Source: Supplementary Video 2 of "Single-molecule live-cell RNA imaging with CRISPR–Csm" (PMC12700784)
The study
The authors develop smLiveFISH, a way to see individual unmodified, endogenous mRNA molecules in living cells. Cells receive plasmids for a catalytically inactive, GFP-tagged RNA-binding CRISPR–Csm complex and for arrays of guide RNAs that tile many complexes along one target mRNA, so that a labelled mRNA should appear as a diffraction-limited spot.

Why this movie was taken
To follow MAP1B mRNA, which encodes a microtubule-associated protein, in untreated human U2OS cells. 48 guides tile its 3′ untranslated region. The Csm proteins carry no nuclear localization signal. There is one greyscale panel, GFP fluorescence: spots report labelled mRNA, and GFP-tagged complex not bound to the target gives a diffuse, homogeneous signal. Wide-field microscope, 100× oil objective, about 48 h after transfection. Recorded at ten frames per second; the printed clock runs from 0.0 to 79.8 s. Some successive frames in the file may be duplicates. Scale bar 10 µm.

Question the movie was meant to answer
Where in the cell are individual MAP1B mRNAs, and how, if at all, do they move over time?

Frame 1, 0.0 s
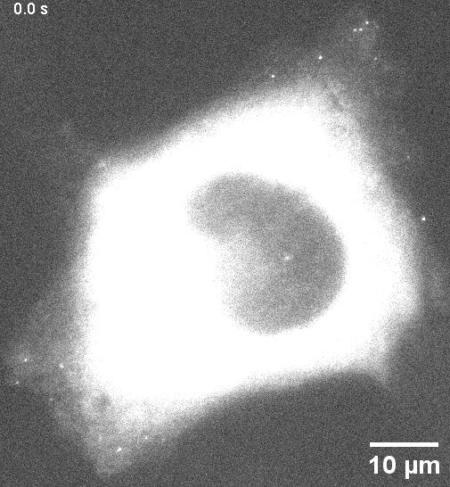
This U2OS cell is carrying its own MAP1B transcripts, which encode a microtubule-associated protein, and has been made to reveal them with GFP-tagged, catalytically dead Csm complexes. Guides can place up to 48 complexes along one 3′ untranslated region, leaving the coding sequence free, so a single mRNA can outshine the unbound pool. An mRNA in cytoplasm may diffuse, sit tethered, or ride motors along microtubules; the movie asks which of these MAP1B mRNAs do, and where.

At the start, the cell holds a large excess of complex in its cytoplasm. Without a localization signal the complex stays mostly out of the indented nucleus, which is much dimmer than its surroundings. Discrete spots, probably single mRNAs, lie in the thin margins and corners of the cell: a cluster of three or so at the tip of one protrusion, others scattered along the opposite protrusion and the flank. This shows that some transcripts have reached the periphery, but not that they are enriched there, because the thick perinuclear cytoplasm is saturated and would hide any spots. One spot over the nucleus may be a nuclear transcript, or an mRNA in cytoplasm above or below it, which wide-field imaging cannot separate. Motion cannot be judged from one frame.

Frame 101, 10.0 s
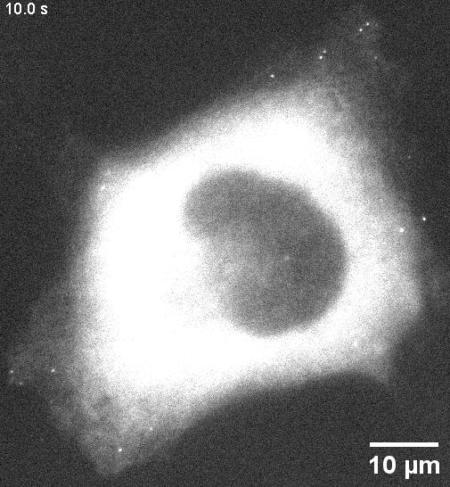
MAP1B mRNAs now split into at least two mobility states. Most bright peripheral transcripts hold position for ten seconds: two at the protrusion tip, two behind it along the edge, one on the outer flank and one in the opposite corner. Free mRNPs would wander micrometres in that time: in fibroblasts β-actin mRNAs diffuse at 0.1 to 0.4 µm²/s [PMC4764586]. These are therefore probably anchored, perhaps to cytoskeleton or membranes.

Others move. The third mRNA of the tip cluster sets off at about 3.6 s, runs nearly 5 µm toward the cell body, turns at 6.8 s, runs about 2.3 µm back out, then turns inward again and draws level with a stationary mRNA by 10 s. It stays visible throughout, and its almost straight legs at about 1.5 µm/s fit bidirectional motor transport, probably on microtubules, rather than diffusion. In the opposite protrusion, two mRNAs shift about 2 µm toward the outer edge while a third stays nearly still.

A flank mRNA comes into view by 5 s and moves about 2 µm outward, so bleaching did not merely unmask a still spot. One at the upper margin is lost after about 5.5 s. The spot over the nucleus stays fixed, compatible with a nuclear transcript or a tethered cytoplasmic one. The diffuse complex dims, most likely by bleaching.

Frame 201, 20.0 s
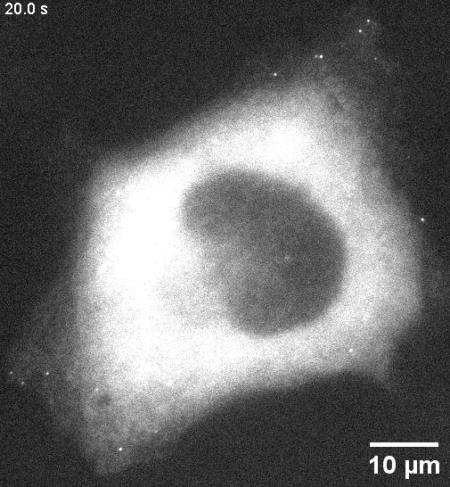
The mRNA that left the tip keeps shuttling along the protrusion, past a stationary neighbour. After passing it, the mobile mRNA rests just over 1 µm behind until about 15 s, runs nearly 4 µm toward the cell body by 17.2 s, then reverses and runs outward, drawing level again by 20 s. Both legs are almost straight, at about 1.7 µm/s. Fast, straight and reversible motion fits bidirectional motor transport, probably dynein and kinesin acting in turn, though neither is labelled. The unmoved neighbour rules out a general flow of the margin. The two spots merge briefly as they pass, so a swap of identity there is possible but unlikely, since the mobile one stays dimmer.

On the flank, the inner mRNA drifts almost 2 µm inward, then disappears by about 17 s. It may have left focus, lost its label or sunk into the bright pool; decay cannot be inferred. Another mRNA near the lower edge wanders over 2 to 3 µm without a lasting direction and stands out better as unbound complex keeps dimming.

The outer flank and opposite-corner transcripts barely move. The spot over the nucleus also stays fixed, which strengthens tethering but does not settle which compartment it occupies.

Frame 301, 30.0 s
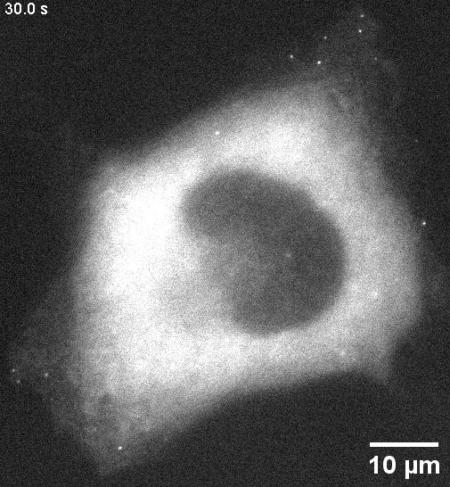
MAP1B mRNAs switch between being held and being carried, so stationary and mobile need not be fixed classes. The mRNA that has been shuttling along the protrusion runs a last 3 µm outward, past its stationary neighbour, and stops at about 22 s. It then stays within about 0.2 µm to 30 s, as if delivered and docked.

The innermost transcript on the protrusion margin, still until just before 20 s, does the same on a shorter scale. It advances toward the tip at about 1.1 µm/s, pauses from about 22.2 to 23.8 s, makes a second run of about 1 µm and is still again from about 25 s, some 3.5 µm from where it was at 20 s. Its path is nearly straight, so a motor, probably kinesin, followed by re-anchoring is likelier than confined diffusion.

Bleaching of unbound complex now reveals mRNAs in thicker cytoplasm too. One lingers near the upper cell margin from about 23 s, and another shows only intermittently beside the nucleus, probably crossing focus. The lower-edge mRNA still wanders over nearly 3 µm, while the corner, outer-flank and nuclear-region spots remain tethered.

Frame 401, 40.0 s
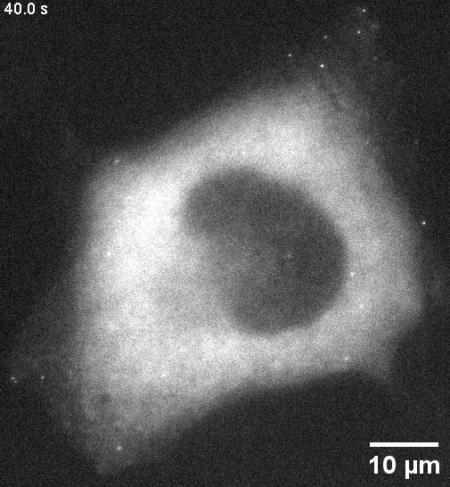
MAP1B mRNAs prove not to be confined to the periphery: as unbound complex bleaches further, several now stand out in thick cytoplasm. Two appear between 35 and 37 s, one in the dense cytoplasm on the side of the nuclear indentation and one below the nucleus, and both then stay within about 1.5 µm. Their abrupt arrival suggests they moved into focus as well as being unmasked.

Beside the opposite face of the nucleus at least three mRNAs share the focal plane by 39 s. One, in view since about 32 s, wanders within roughly 2 µm. A second, nearer the nuclear edge, appears around 37 s and keeps within about a micrometre. A third shows up at 39.2 s, about 4 µm farther along, while the other two are still visible, so neither of them ran there. These look like slowly diffusing or loosely held molecules that drift in and out of focus.

The upper-margin mRNA vanishes after 35 s. A spot at the upper corner from about 36 s lies some 15 µm away, too far to link safely.

In the tip-bearing protrusion the mRNA that stopped at 22 s stays docked within about 0.1 µm. Other protrusion transcripts shift by about a micrometre or less, as expected of tethering. The flank and nuclear-region spots hold still.

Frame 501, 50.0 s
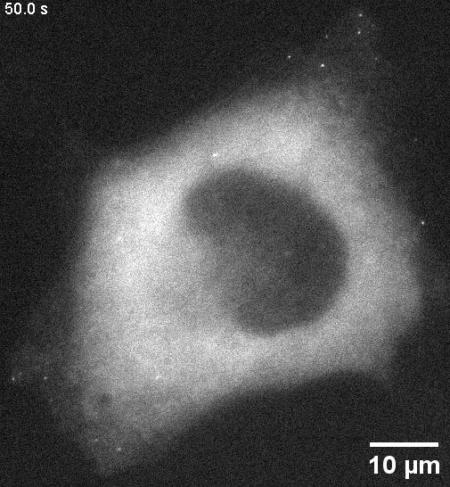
MAP1B mRNAs in the thick cytoplasm wander, while those in the thin margins stay put. Beside the nuclear face away from the indentation, the mRNA in view since about 32 s can be followed, with short dropouts, until almost 50 s. It stays within about a micrometre at first, moves nearly 3 µm along the nucleus between about 42.6 and 44.6 s, then lingers again. That pace is within reach of diffusion and needs no motor. Other mRNAs nearby are in focus for only a second or two, and spots several micrometres apart are seen together at 46.8 s, so the changing positions there are mostly different molecules crossing focus.

Above the nucleus, an mRNA shows at 43.2 s and again, bright, within a micrometre at 50 s. It could be one loosely held molecule moving through focus, or two.

The mRNA in the dense cytoplasm by the indentation has now crept almost 3 µm, about half of it between 46.8 and 48.4 s, so it is not firmly held. The upper-corner mRNA also stays in view, wandering about 2 µm. Most protrusion and flank transcripts shift less than a micrometre. Thin cytoplasm keeps them in focus, but their lack of lateral movement still points to anchoring.

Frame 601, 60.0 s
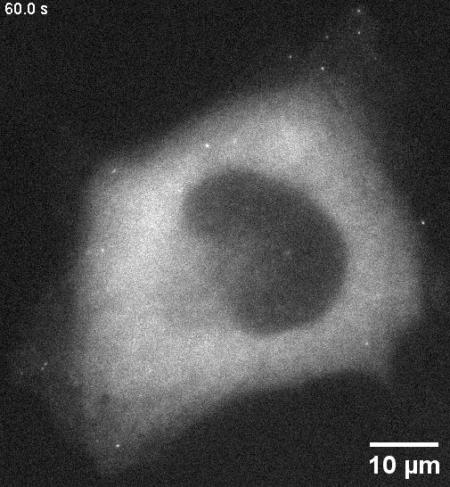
A MAP1B mRNA in the opposite protrusion is suddenly carried inward. The outermost transcript there, which had kept within about 2 µm since 10 s, runs more than 4 µm toward the cell body between about 51.4 and 53.6 s. It moves at about 2 µm/s, passes a neighbour that stays put, and then lingers beside a third mRNA. A fast one-way run past a still neighbour suits a motor, probably dynein if microtubule minus ends face the cell centre, as is usual.

In the thick cytoplasm, movement is slower and less directed. The mRNA on the indented side of the nucleus works its way about 3 µm toward the cell edge in zigzag steps of roughly a micrometre, more like hindered diffusion than a steady run. The mRNA above the nucleus is visible throughout, so it is probably one molecule, but it shifts about 2.5 µm between 53.2 and 55 s, so "loosely held" was too strong.

Near the upper corner, two mRNAs are visible together from about 57.4 to 59.4 s, some 4 µm apart. One wanders within a micrometre or two and is lost. The other moves about 1.5 µm and comes to rest at 59.8 s.

Beside the far nuclear face, spots still come and go. The flank, nuclear-region and most tip transcripts remain anchored.

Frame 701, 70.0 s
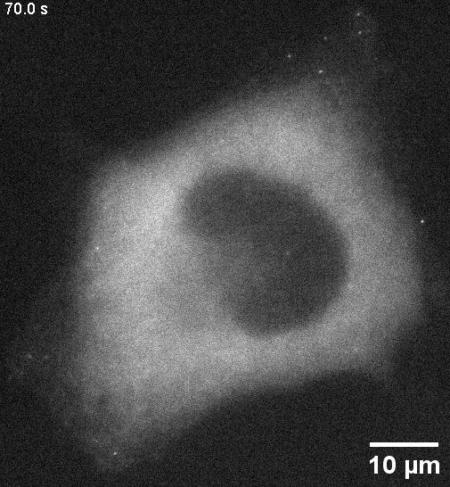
MAP1B mRNAs keep alternating between travel and rest. The upper-corner transcript that came to rest at 59.8 s now stays within about 0.2 µm until 67.4 s, far stiller than the wandering mRNAs in thick cytoplasm, so it is probably anchored. It is gone by 68.4 s, through release, defocus or label loss; decay cannot be inferred. The mRNA on the indented side of the nucleus also slows, ending only about 1 µm nearer the cell edge, so its earlier drift was not a sustained run.

The mRNA above the nucleus works its way about 2.5 µm toward the tip-bearing protrusion by 68.4 s, then shows only faintly and intermittently nearby. Averaging about 0.3 µm/s, it could be diffusing with hindrance or making interrupted motor runs. In the opposite protrusion, two mRNAs that had come together part, and one moves about 2 µm outward over some 7 s. Between the far nuclear face and the flank, spots still shift or disappear within seconds.

The lower-corner transcript creeps roughly 1 µm toward the corner. Outward motion argues against retrograde actin flow, so a loose tether is likelier. Tip, outer-flank and nuclear-region mRNAs remain anchored.

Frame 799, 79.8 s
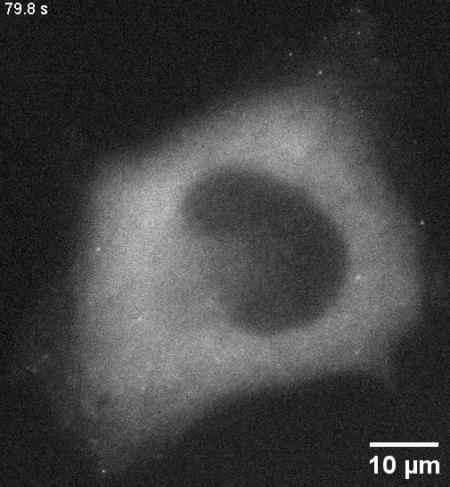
A MAP1B mRNA at the lower corner now travels outward persistently, so my loose-tether reading of it no longer holds. It covers about 3 µm toward the cell tip in 9.8 s, in two bouts of roughly 0.5 µm/s, from about 71 to 73 s and from about 77 s, with a pause of some 3 s between them and no clear turning back. The corner of the cell does not visibly advance, so the mRNA moves through it rather than with it. That consistent direction is hard to get from diffusion. The pace is slow for an unbroken kinesin run, but would suit short runs with pauses, or attachment to a growing microtubule end. Neither motors nor microtubules are labelled, so the carrier is a guess.

In the thick cytoplasm, the mRNA on the indented side of the nucleus stays within about half a micrometre. Other spots come and go, including a bright one beside the far nuclear face at 79.8 s, probably newly in focus.

Tip and outer-flank mRNAs remain anchored but dimmer. The nuclear-region spot is barely detectable by the end, which bleaching could explain without RNA loss. MAP1B mRNAs thus occupy both the periphery and the thick cytoplasm, some anchored, others wandering or carried in runs.

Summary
This U2OS cell spreads its MAP1B mRNAs through its cytoplasm and handles each one separately: held, wandering or carried. Csm–GFP complexes on the 3′ untranslated region mark each transcript, while unbound complex fills the cytoplasm and initially hides mRNAs in its thick parts. At 0 s, transcripts show mainly in the protrusions, corners and flank. As the diffuse signal falls, probably by bleaching, others appear around the nucleus, mainly from 20 to 40 s.

The clearest carried mRNA leaves one protrusion tip at about 3.6 s and shuttles in and out along almost straight legs at 1.4 to 1.8 µm/s, passing a stationary neighbour twice. It stops at about 22 s and stays docked to the end. Another on the same margin advances about 4 µm between 19.6 and 25 s, then stops. In the opposite protrusion, one runs more than 4 µm inward at about 2 µm/s between 51 and 54 s. The lower-corner mRNA stays nearly still for about 55 s, then moves about 4 µm outward from 60 s to 79.8 s. The outer-flank mRNA shifts by only about 0.6 µm in 80 s, so it is probably anchored. Around the nucleus, mRNAs wander, and many come and go within seconds, probably by crossing the focal plane. Motors and tethers are inferred, since neither is labelled.

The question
The movie answers this largely for this one cell. MAP1B mRNAs occupy both the periphery (0 s) and the thick perinuclear cytoplasm (40, 60 and 79.8 s). It does not show peripheral enrichment, because thick cytoplasm hides spots. Mobility clearly differs: compare the outer-flank mRNA in all five frames with the lower-corner mRNA at 60 and 79.8 s. The 20 and 40 s frames bracket the margin mRNA's advance and the shuttling mRNA's docking. Directed transport is well supported for the shuttling mRNA, which stays visible through fast, straight, reversing runs, although its identity as it passes its neighbour is inferred. Around the nucleus, diffusion of several molecules through focus explains the changes as well as transport. One cell, without a microtubule marker or drug treatment, cannot establish mechanism or proportions.

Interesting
1. Some mRNAs run and then stop for good. The shuttling mRNA reverses four times before docking, and the lower-corner mRNA goes from rest to outward travel in bouts after 60 s. This could be opposing motors on one mRNP, with anchors that capture or release it. I am confident of the movements, not of the carrier. Tracking with labelled microtubules, nocodazole, and kinesin or dynein inhibition would test it.

2. A spot over the nucleus shifts by less than 1 µm and fades. It could be a nuclear transcript, perhaps at its gene, or a tethered cytoplasmic mRNA; my confidence in a nuclear position is low. Z-stacks with a nuclear-envelope marker, plus intron FISH, would distinguish these.

3. Neighbouring mRNAs in the tip-bearing protrusion move independently: the outermost shifts about 1.5 µm outward between 20 and 40 s, a nearby one barely moves, and one behind creeps about 2 µm inward over the movie. Separate tethers, possibly with local translation, could explain this. Uniform drift cannot. In fibroblasts, puromycin moves β-actin mRNAs into a faster-diffusing state [PMC4764586], so ribosomes may slow or hold mRNAs here too. Actin disruption, puromycin and nascent-MAP1B detection would test it, with FISH on unlabelled cells checking for effects of bound complexes.

